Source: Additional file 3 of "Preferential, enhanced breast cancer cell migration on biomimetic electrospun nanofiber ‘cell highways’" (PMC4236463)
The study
The authors make mats of electrospun polycaprolactone (PCL) nanofibres, either aligned or randomly oriented, as a synthetic stand-in for tumour extracellular matrix. They seed human breast cell lines on them, with or without a gel releasing the chemokine CXCL12, and track single cells by time-lapse microscopy.

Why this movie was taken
It shows one cell line, MDA-MB-231 human breast cancer cells, on aligned nanofibre; a companion movie shows the same line on random nanofibre. Cells are loaded with CellTracker Green CMFDA, a live-cell dye (green); the fibres are not labelled. The caption mentions no CXCL12 gradient, and does not say whether a blank gel was present. Single panel, Olympus IX81 confocal time-lapse microscope. By the methods, one image every 30 min for 24 h, starting when medium was added after 2 h of adhesion; the 49 frames fit this. No clock or scale bar is given, and the fibre direction in the image is not stated.

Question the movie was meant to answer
What shapes do these cells take on aligned nanofibres, and how, if at all, do they move over a day?

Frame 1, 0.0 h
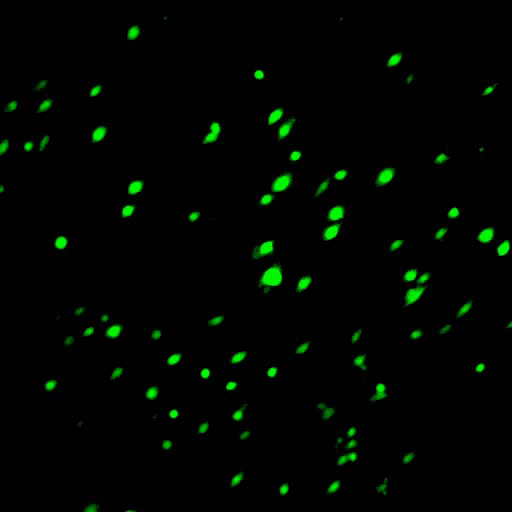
MDA-MB-231 cells are mesenchymal-like, triple-negative breast cancer cells that usually crawl singly, and here they have already begun to take their shape from the fibres beneath them. In other work, such cells grip a fibre through integrin adhesions, and because adhesive surface is continuous only along the fibre, actin-driven protrusion and actomyosin tension build up on that axis. The cell then elongates and tends to shuttle lengthwise, much as tumour cells follow aligned collagen. The movie asks whether that guidance holds for a day, and whether the cells travel or only stretch.

After about 2 h of adhesion, most cells are short ovals or spindles whose long axes share one oblique direction. The fibres are unlabelled, so this common axis is my best inference for their direction. Spreading is incomplete: several cells remain round, probably weakly attached, while a few taper into a point at one or both ends, probably early protrusions. Most cells sit singly, with some pairs and small clusters. CellTracker, a dye retained in the cytoplasm, reports cell bodies well but may miss thin processes; its uneven brightness probably reflects loading and cell thickness. One frame cannot show movement, and alignment alone does not give a direction of travel.

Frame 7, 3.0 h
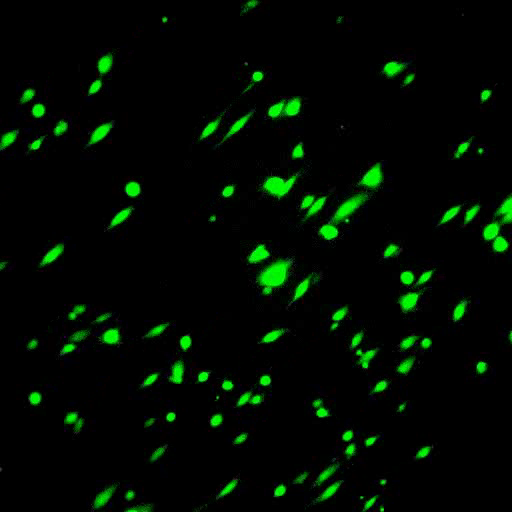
The cells are now polarising strongly along the fibre axis, and some are crawling on it. Spindles have lengthened gradually along the same oblique axis: an early round cell is now a spindle, and a touching pair has separated into two slender, parallel cells. Near the upper edge, a rounded cell stays almost in place while sending a thin process along that axis. This supports contact guidance, probably with adhesions maturing and actin protrusion persisting at the cell ends.

Travel is modest for most cells and not shared in one direction. One cell near the upper left moves obliquely by about four body lengths in 2 h, then partly returns, consistent with shuttling.

Shape remains reversible. Two neighbours diverge, one elongating while the other rounds by 1.5 h. A small cell in the left group rounds by 1.0 h and is two touching cells at 3.0 h, probably the first division. Another rounds by 0.5 h and is still round and undivided, longer than a typical mitosis, so weakened adhesion or stalled division are both possible. Larger apparent areas may partly reflect focus or brightness as well as spreading.

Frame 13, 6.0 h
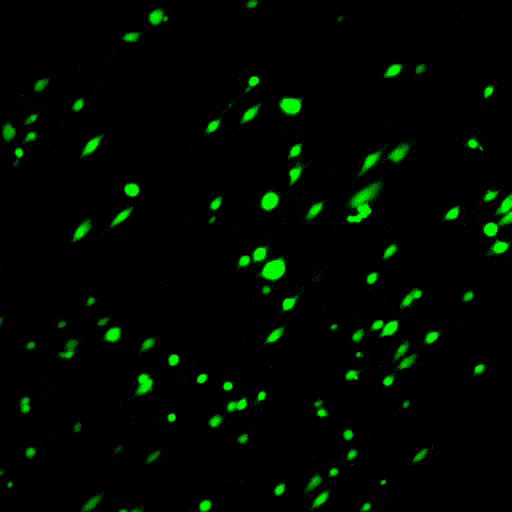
The population now divides as well as crawls, and cells return to the fibre axis afterward. A large, spread cell right of centre rounds up by 3.5 h, becomes two touching round cells at 4.0 h, and by 5.0-6.0 h both are spindles along the common axis. At least three more round cells split between 4.0 and 5.5 h: one near the upper left edge, one at lower left, and one at right that had been round for about 3 h. This is very probably mitosis: cells usually dismantle adhesions to divide, and the clearest daughters apparently re-read the fibres within about an hour.

Migration is clearer than before. Two cells near the upper left advance several cell lengths obliquely in the same direction, while a spindle on the right drifts the opposite way, so the fibres seem to set an axis without a shared heading.

Not all rounding resolves cleanly. A round cell beside the long central spindle turns lobed at 5.5 h, perhaps through blebbing, abnormal division or early death. The long-rounded cell on the left remains undivided, making normal mitosis unlikely. Many spindles look shorter, but the images have darkened and hide thin tips, so this cannot be read as retraction.

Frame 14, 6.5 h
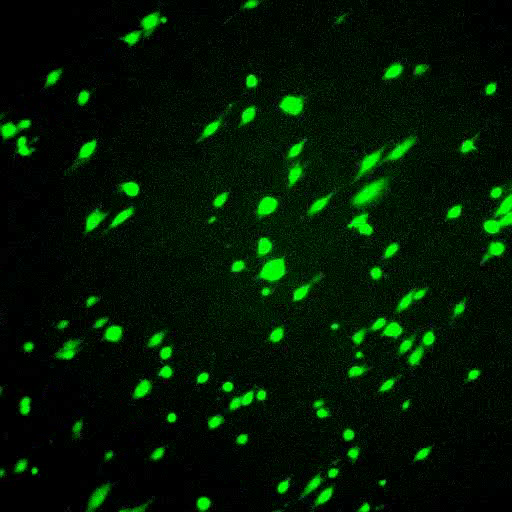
The cells are shuttling along the fibre axis, lengthening and shortening their processes as they crawl. Below the large round cells at centre, one spindle slides obliquely upward until its tip meets a dim strand on its own line. That strand was already faintly visible apart from the cell at 4.0 and 6.0 h, so it is not simply a new leading edge; it may be an older process, a fragment or a dim neighbour on the same fibre. The upper-left pair has stalled, its leader slipping slightly back, while two cells nearer the left edge move obliquely upward and a cell on the right moves in the opposite direction, again showing an axis without a shared heading.

Protrusions turn over within 30 min. The rounded cell near the top loses its long process as a neighbouring spindle extends one along the same line, perhaps using the same fibre. That loss is probably real retraction, because thin tips elsewhere show better in this brighter image.

The long-rounded cell on the left now has a small point, possibly reattaching. The lobed cell has separated from the central spindle but stays lobed, its fate unresolved.

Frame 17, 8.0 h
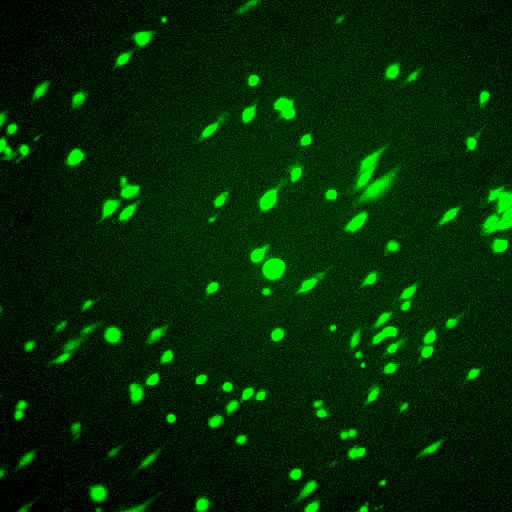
Several cells are now dropping out of the spindle state, while at least one returns to it, so guidance by the fibres competes with rounding. The large angular cell at centre becomes nearly spherical by 7.0 h and stays undivided. A broad spindle near the lower left and a tailed one at left shorten into round cells by 8.0 h. Mitotic entry is plausible, especially for the large cells, but simple detachment could look the same. One central spindle extends a long thin process at 7.5 h, then is compact 30 min later, implying fast loss of adhesion or contractile retraction.

Toward the lower right, a long-round cell gives way to two small touching cells at 8.0 h, probably a division.

The lobed cell curls at 7.0 h, then smooths and elongates along the common axis, so the early death I considered now looks unlikely. The large lobed mass near the top is a pair of cells that pressed together from 3.5 h and now share one outline, so its lobes need not mean blebbing or abnormal division. The long-rounded cell on the left becomes branched by 8.0 h, probably spreading again without dividing. The upper-left pair reverses at 7.5 h and slides toward the lower left.

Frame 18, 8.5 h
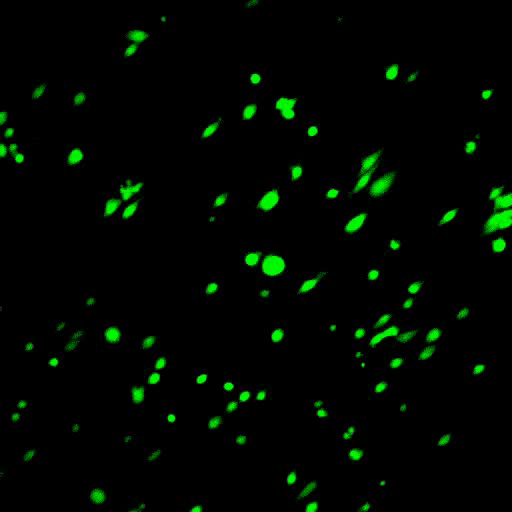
The cells keep sliding short distances along the fibre axis, in both directions. Toward the lower right, several spindles and ovals advance obliquely upward by up to about a body length, while stationary neighbours rule out stage drift; a few cells at the left edge and lower down move the opposite way. Local clusters may therefore share a heading briefly, though one interval cannot show persistence.

In the upper-left pair, the lower cell turns back obliquely upward and closes on its partner, which broadens and turns partly off-axis, so contact may be disturbing its polarity.

Rounding also continues. A slender lower-left spindle becomes a compact, bright ball, and the tailed cell beside the large central sphere pulls in most of its process, probably through adhesion loss and actomyosin contraction. That sphere remains undivided after about 1.5 h, so mitosis is still possible. Fainter tips missing elsewhere may reflect this darker image.

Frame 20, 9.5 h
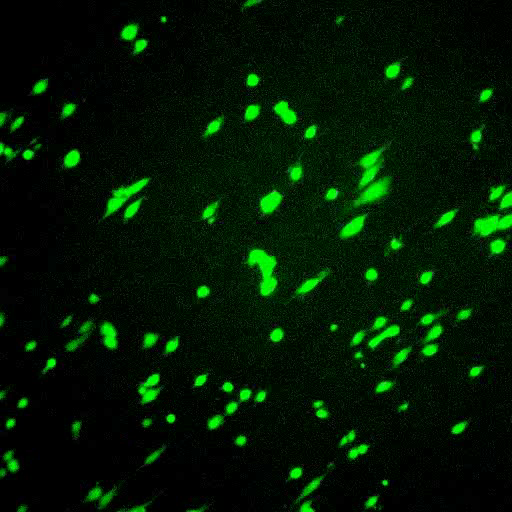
Some of the cells that rounded up are now dividing, so part of the apparent loss of guidance at 8.0 h was probably mitosis rather than detachment. Near the lower left edge, a large sphere becomes two touching cells by 9.0 h, and both are spindles on the common axis by 9.5 h, again consistent with rapid re-adhesion to the fibres. At left, another sphere becomes a stacked pair by 9.5 h. By contrast, two cells seen side by side lower right of centre at 9.0 h are not daughters: one crawled into the other by 7.5 h, they shared an outline, and now they part.

The giant central sphere resolves less neatly. It bends into a crescent at 9.0 h, then becomes a constricted, lobed mass off the fibre axis and pressed against its neighbour. Division is likely, but abnormal cytokinesis or uneven re-spreading remains possible.

Other cells regain the axis without visible division: a branched cell in the left trio straightens into a spindle, and the compact lower-left ball regrows a process. The upper-left pair has stalled, rearranging around each other.

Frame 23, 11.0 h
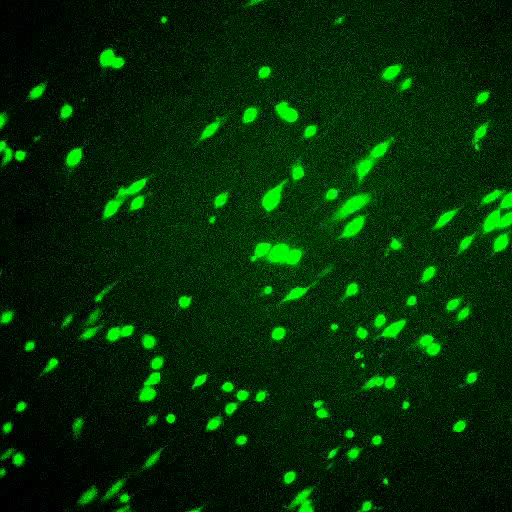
The fibre axis still directs crawling, with body and rear moving out of step. Right of the central trio, a round cell extends a thin process toward the lower left by 10.5 h, then its body shifts that way. The nearby long spindle slides likewise while its rear process stays stretched behind, probably through slow adhesion release. Farther right, a dumbbell-shaped cell moves the opposite way, drawing in its rear to become a stout spindle without dividing.

The giant lobed mass and its neighbour resolve into three rounded cells by 10.5 h, consistent with the giant cell dividing. They sit in a row off the axis, and the left daughters separate yet remain round. So re-alignment within an hour, suggested at 6.0 h, is not universal; persistent contact may delay it.

The large ovoid cell above regrows an axial process, while the upper-left pair resumes moving toward the lower left, compact and touching.

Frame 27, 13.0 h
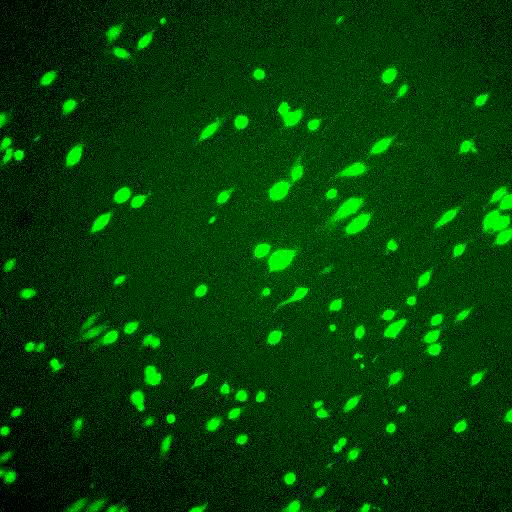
The cells are now separating along the fibre axis after contact, while some divisions look complete and others doubtful. Lower right of centre, a touching pair parts by 11.5 h: one slides toward the lower left while the other edges the opposite way, consistent with contact inhibition of locomotion channelled by the fibres.

The compact upper-left pair becomes a three-lobed group at 12.0 h, then three separate cells by 12.5 h. Its larger member probably divided, though a hidden third cell is possible; two of the three lie on the axis by 13.0 h. Left of centre, a single round cell becomes two about half its size at 12.0 h, also probably a division.

In the central row, the middle and right cells merge into one large outline by 11.5 h, then taper axially. My reading of a completed division is therefore less secure: failed cytokinesis, fusion or overlap could explain it.

Below, the long spindle loses its thin connection by 13.0 h, leaving a faint strand on the same line. A dim patch was already there apart from this cell at 4.0 and 6.0 h, so a torn process, an older fragment or a dim neighbour are all possible.

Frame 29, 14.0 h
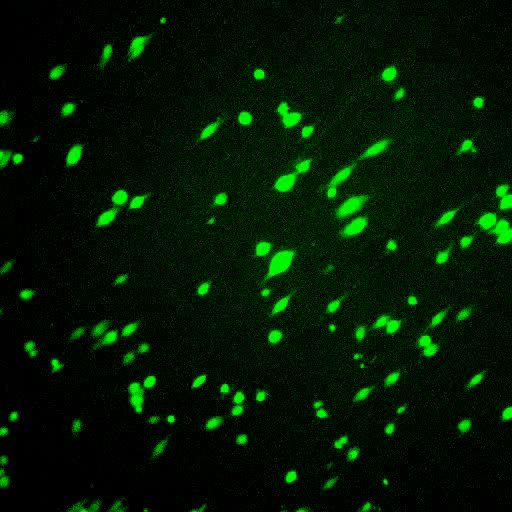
The cells are converting stretched processes into travel along the fibre axis. Below the central giant, the long spindle pulls its body toward the lower left into its tapered front by 13.5 h, after losing its rear connection, then shows a fine tail on the opposite side by 14.0 h. The faint strand stays put, so it is anchored independently of the cell, whatever its origin. Farther right, another spindle goes the opposite way in two steps, covering over a body length and extending a thin process ahead, so cells still share an axis but not a heading.

Touching cells also part: near the lower left, the two cells that appeared at 12.0 h pull apart by 13.5 h and lie strung along the axis, probably as daughters. Below them, an outline that two cells had formed by touching opens at 14.0 h, one part now touching the cell below, so this is separation rather than late cytokinesis. The upper-left trio instead regroups, two cells apparently overlapping.

The central giant now tapers as one axial spindle, which fits failed cytokinesis, fusion or overlap. Its left neighbour stays round. A small round cell now touches the lower end of a spindle to the giant's upper right.

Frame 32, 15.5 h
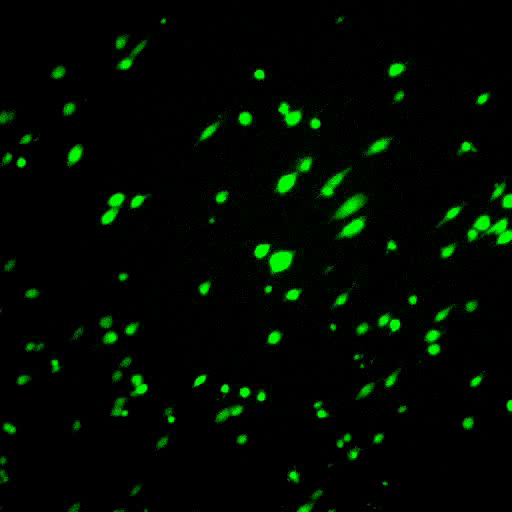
The cells are remodelling processes faster than they travel, so guidance looks like repeated reach and release along the fibres. Right of the central giant, a spindle extends a long, thin process obliquely upward at 15.0 h, then pulls most of it in by 15.5 h, its body having moved only slightly that way. The spindle below the giant advances in the same direction and rounds by 15.0 h, probably as rear adhesions release and actomyosin contracts. The darker last image may hide some tips.

The giant loses its lower taper by 14.5 h and becomes broad and angular without dividing, so its taper comes and goes and does not tell one cell from two overlapping ones.

The overlapping upper-left cells separate end to end by 14.5 h, showing they had not fused. Their neighbour apparently slides toward the lower left, then reverses. The lower-left cluster splits by 15.0 h, whereas other cells make new contacts, so adhesion between cells is probably transient.

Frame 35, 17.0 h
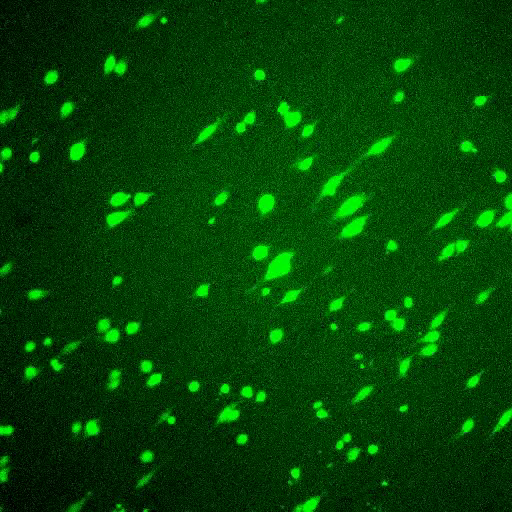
The cells keep dividing and travelling along the fibre axis, still with no shared heading. Near the top centre, a round cell becomes lobed by 16.0 h and two small cells by 16.5 h. They separate slightly, strung along the axis, very probably as mitotic daughters.

Above the central giant, the large ovoid cell leaves its neighbour and slides steadily toward the lower left by about a body length, growing rounder as it goes. Smooth travel without a long spindle suggests that marked elongation is not required for guidance. At right, a small cell leaves its cluster the same way and meets another by 17.0 h. One upper-left cell heads the opposite way while the other two regroup.

The giant tapers axially again by 16.5 h, undivided. Two spindles to its upper right now appear bridged by a thin process, but the last image is much brighter, so this may be newly visible rather than new. By the same logic, my 15.5 h retraction is insecure.

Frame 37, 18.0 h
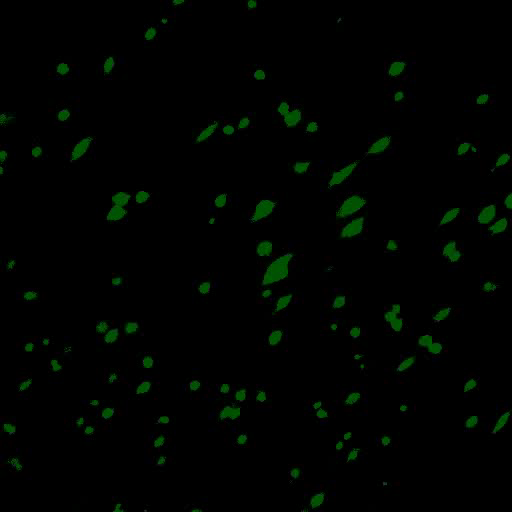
The cells are travelling along the fibre axis in both directions, and some now cover distance quickly. Near the upper left, one cell of a touching pair extends obliquely by 17.5 h and crawls nearly two body lengths further by 18.0 h, while its partner stays. This again fits contact repulsion channelled by the fibres, though chance separation is possible. A spindle above it takes the same heading, whereas the top-centre daughters both slide toward the lower left, drifting apart.

The lower of the two bridged spindles moves toward its partner by 17.5 h, so the process probably led and pulled the body forward; a faint link remains at 18.0 h.

A large left cell and the ovoid cell above the giant lengthen axially even though the last image is very dim, so this is real repolarisation. Elsewhere, missing tips cannot be read as retraction.

At lower left, two touching cells become three by 17.5 h, but the larger outline had formed at 16.5-17.0 h where at least two cells lay together at 16.0 h, so it is more likely separating than dividing. On the right, two pairs press together off-axis, and the giant stays undivided.

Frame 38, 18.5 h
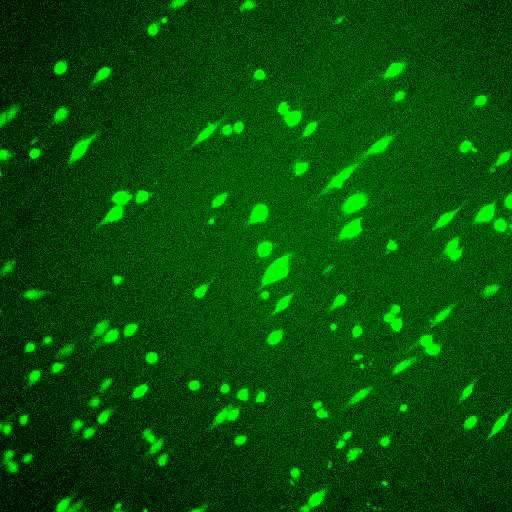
The cells are crawling short distances along the fibre axis while several lose part of their taper. Right of the lower centre, an oval slides obliquely upward and becomes a slender spindle. A spindle near the upper left travels toward the lower left by about half a body length, so there is still an axis without a shared heading.

The ovoid cell above the giant draws in its upper taper and becomes a teardrop, and a large cell to its right rounds off. This image is much brighter, so these losses are real, probably through adhesion release and contraction; the axial lengthening I noted at 18.0 h was short-lived. Conversely, many newly visible tails may simply have been too dim before.

The bridged spindles stay linked but move no closer, so their connection is not steadily reeling them together. The giant remains tapered and undivided.

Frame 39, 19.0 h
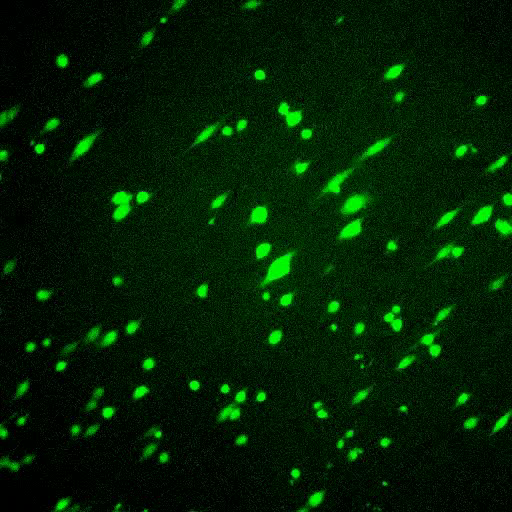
The cells are breaking contacts and re-elongating along the fibre axis. On the right, one of the off-axis pressed pairs opens: one member becomes a spindle with a long tail toward the lower left, while the other stays round beside it. A second touching pair lower down parts too, its upper cell lengthening axially. This suggests that contact had been suppressing alignment, although the cause could be the reverse.

Several upper-left cells slide toward the lower left, one changing from a ball to a spindle. Near the lower left, a compact cell travels about a body length that way and elongates, while a small spindle at the right edge heads the opposite way.

Other cells contract. The spindle below the giant shifts obliquely upward and becomes compact, probably pulling its rear in. The giant's lower taper sharpens even in this darker image, so that extension is real; it remains undivided. The bridged spindles' link is barely visible, but dimness prevents calling it broken.

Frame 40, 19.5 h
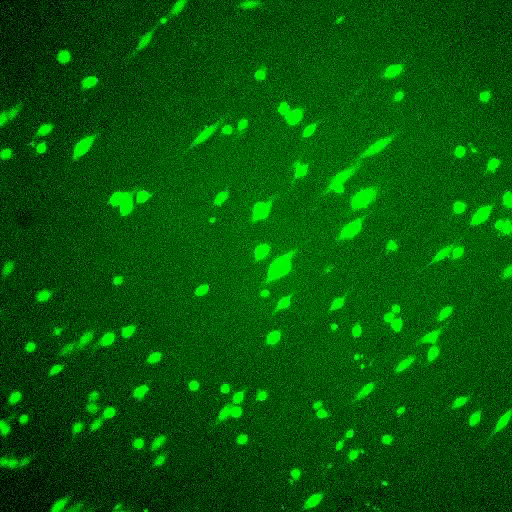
The cells are cycling between spindle and compact forms as they crawl along the fibre axis. On the right, a spindle shifts obliquely upward by nearly a body length and becomes a ball; another above it shortens almost in place. This image is brighter, so those losses of taper are real, probably rear release with actomyosin contraction, although the ball could also be entering mitosis. Conversely, a round cell near the top centre becomes a clear spindle, too large a change for brightness alone.

Headings remain mixed: the large cell right of centre slides obliquely upward, while several lower-left cells move the opposite way. At the right edge, a compact cell becomes bilobed, possibly dividing or revealing an overlapping pair.

The bridged spindles' link is visible again, so its fading at 19.0 h was probably dimness. The giant's lower taper shortens slightly, making its extension brief; it remains undivided. Two of the left trio now share one outline, but overlap or brightness could explain that.

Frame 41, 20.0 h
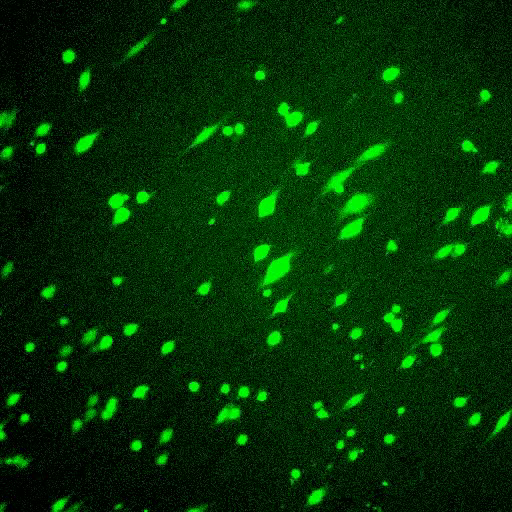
The cells are reversing along the fibre axis, which strengthens the shuttling reading. On the right, the ball formed at 19.5 h re-elongates and slides back toward the lower left undivided, so mitosis now looks unlikely. The large cell right of centre also turns back toward the lower left, whereas one near the lower left crawls obliquely upward by about a body length. Polarity probably flips between two ends on the same fibres.

The upper bridged spindle draws in its far tip and shifts toward its partner, with the link still visible. This fits contraction along a shared process, although crawling on a common fibre would look similar.

Two of the left trio separate, so their shared outline was contact or overlap. At the right edge, the bilobed cell becomes ragged and speckled; I therefore favour early death with dye loss over the division I suggested, though defocus is possible. The giant stays tapered and undivided. Tips missing elsewhere may reflect this darker image.

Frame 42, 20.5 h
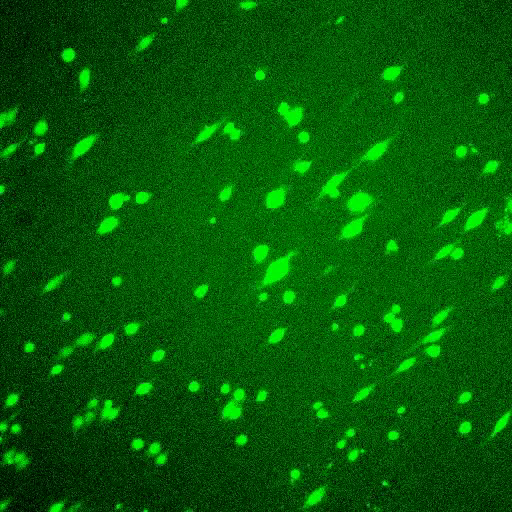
The cells keep switching between spindle and compact forms while sliding both ways along the fibre axis. The spindle below the giant moves obliquely upward and becomes a ball, and the ovoid cell above shifts the same way and rounds up. Since this image is brighter, both losses of taper are real, probably rear release with contraction, although the ball could be entering mitosis. Conversely, a ball farther below becomes a spindle, and a small oval near the left edge lengthens strongly.

The lower member of the left trio breaks away toward the lower left, elongating as it leaves, again consistent with contact repulsion along the fibres.

The bridged spindles edge slightly apart while staying linked, which weakens the contractile pull I suggested at 20.0 h. Farther right, a pointed cell rounds and draws away from a small bright piece beside it. That piece has been there through most of the movie, so the cell is moving off old debris or a small neighbour rather than tearing a process. The speckled right-edge cell looks more broken up, supporting early death. The giant remains tapered and undivided.

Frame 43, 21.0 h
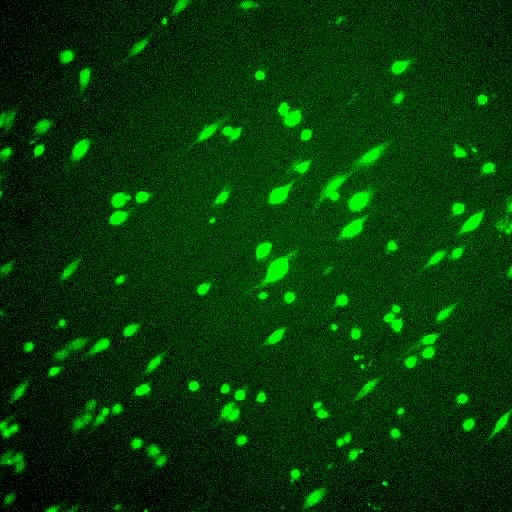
The cells are again reversing and swapping between round and spindle forms on the fibre axis. The lower member of the left trio slides back toward its partners, so the contact repulsion I suggested at 20.5 h was at best brief; ordinary shuttling explains it equally well. At lower left, two ovals become spindles and an existing spindle crawls obliquely upward by about half a body length. Since this image is darker, the elongation is real, probably renewed protrusion with end adhesions holding.

On the right, two spindles shift obliquely upward and become compact balls, probably as their rears release, though mitotic entry is possible. A touching pair there parts, one cell sliding toward the lower left, and a lobed lower-left cluster opens into separate cells.

The ovoid cell above the giant regains its upper taper undivided, so its rounding was transient contraction. The giant also lengthens its lower taper without dividing. The upper bridged spindle moves toward its partner again, so their spacing fluctuates.

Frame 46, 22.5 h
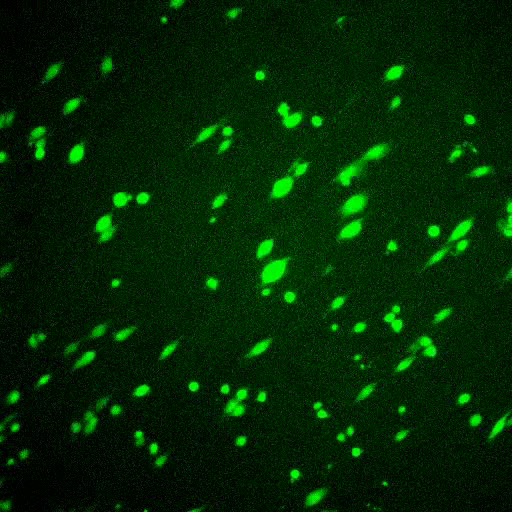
The cells are sliding along the fibre axis and reversing, and the longer tracks show that polarity can persist for an hour or more before it flips. At left, a spindle crawls steadily obliquely upward by two to three body lengths, while the lower member of the left trio heads the opposite way at the end; they now touch. Three upper-left cells all move toward the lower left, one turning from a ball into a spindle despite the darker image, so local headings can coincide.

Other cells backtrack quickly. Left of the spindle below the giant, a cell jumps upward and rounds by 21.5 h, then slips partly back and re-elongates undivided. On the right, a round cell stretches into a spindle at 21.5 h, slides about two body lengths toward the lower left and is a ball again by 22.0 h, then partly returns, so stretching seems to come before the move.

The lower bridged spindle shortens and closes on its partner in the last 30 min, probably by rear release. The giant pulls in its lower taper, still undivided. At upper right, the cell that had drawn away from the small piece becomes ragged and is joined to it by a beaded strand from 21.5 h, perhaps through blebbing or early death.

